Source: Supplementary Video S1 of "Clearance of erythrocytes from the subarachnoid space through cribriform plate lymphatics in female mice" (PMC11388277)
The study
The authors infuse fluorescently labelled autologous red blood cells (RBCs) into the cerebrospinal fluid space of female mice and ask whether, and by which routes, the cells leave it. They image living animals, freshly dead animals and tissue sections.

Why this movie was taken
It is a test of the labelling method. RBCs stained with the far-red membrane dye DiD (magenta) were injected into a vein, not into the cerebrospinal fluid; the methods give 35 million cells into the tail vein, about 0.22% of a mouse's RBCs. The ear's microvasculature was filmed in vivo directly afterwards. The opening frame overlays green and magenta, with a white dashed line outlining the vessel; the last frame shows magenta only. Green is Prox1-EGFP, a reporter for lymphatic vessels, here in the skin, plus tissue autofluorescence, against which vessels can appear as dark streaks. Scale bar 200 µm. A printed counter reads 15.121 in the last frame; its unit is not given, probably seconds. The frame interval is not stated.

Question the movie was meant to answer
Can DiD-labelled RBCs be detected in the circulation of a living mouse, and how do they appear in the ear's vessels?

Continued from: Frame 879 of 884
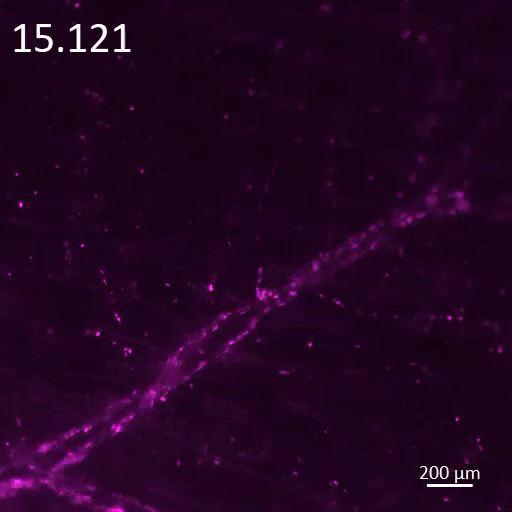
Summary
The heart drives red cells through the ear's arterioles, capillaries and venules. About one cell in 450 carries DiD, so each vessel shows only a sparse sample of its traffic. From counter 0 to 15.121 (probably seconds; the study's other ear recording labels its counter in seconds), labelled cells keep passing while the vessel paths stay fixed.

The trunk is an artery and a vein that cross at constant places and carry cells in opposite directions. Toward the fork, the artery's beads shift at about 1.3 to 2 mm/s; away from the fork, the vein's shift at about 1 to 1.3 mm/s. At the fork, adjacent branches likewise show outflow and return, and one outflow branch is nearly free of labelled cells from about 9.2 to 10.2. The joining branch carries cells outward near 1 mm/s, as an arteriole would. The slanting vessel and at least two others drain trunkward at 0.7 to 0.9 mm/s, a narrower path near 0.3 mm/s, and capillary-like segments at 0.05 to 0.1 mm/s. Side vessels empty and refill with labelled cells, most simply because stretches of unlabelled blood pass between them. Actual cell entry into or exit from the trunk is inferred, since junctions are not resolved.

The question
The movie clearly answers that DiD-labelled red cells can be detected in the circulation of a living mouse. Within the outlined trunk they form streaks in the overlay (frame 1) and dense beads in the recording (frames 339 to 879). In fine vessels they are separate dots, dashes or single-file rows. Stepwise advance in frames 363 to 381 and 435 to 471, and opposite drift of beads in the trunk's two strands, show that the signal travels with blood and is not vessel-wall dye.

It answers only partly how individual cells behave: clusters are not resolved, and no unlabelled control is shown. Long-term survival and normal function are not tested.

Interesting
1. Neighbouring vessels keep different speeds and directions throughout, from about 0.05 to 2 mm/s. Local resistance may set flow. I am confident of the main directions, which recur across the recording, and moderately sure of the speeds. Most side vessels here are faster than the under 0.1 mm/s reported for ear capillaries and venules by line scanning (PMC6048163), so vessel class by speed alone is unsafe. Faster line scans with a plasma dye would measure speed and diameter together.

2. Labelled cells often arrive in groups separated by gaps, including about one unit without them in an artery branch while its paired vein stays supplied. This could be random spacing, uneven splitting at upstream branches, brief arteriolar narrowing, or sticking caused by staining. Confidence in the bursts is high, in their cause low. Arrival times could be compared with a random model, doublets counted before injection, and two differently stained populations co-injected.

3. A bright spot far from the trunk and two rounded patches at the fork stay fixed from counter 0 to 15.121, with similarly placed signal in the overlay, while neighbours move. They could be stalled cells, cells taken up by phagocytes, or fixed fluorescence. The study's other ear recording, after infusion into the cerebrospinal fluid, also shows motionless spots, so fixed skin fluorescence is plausible. Their immobility is clear, their identity unknown. Imaging before injection, then with vessel and macrophage markers, would separate these.

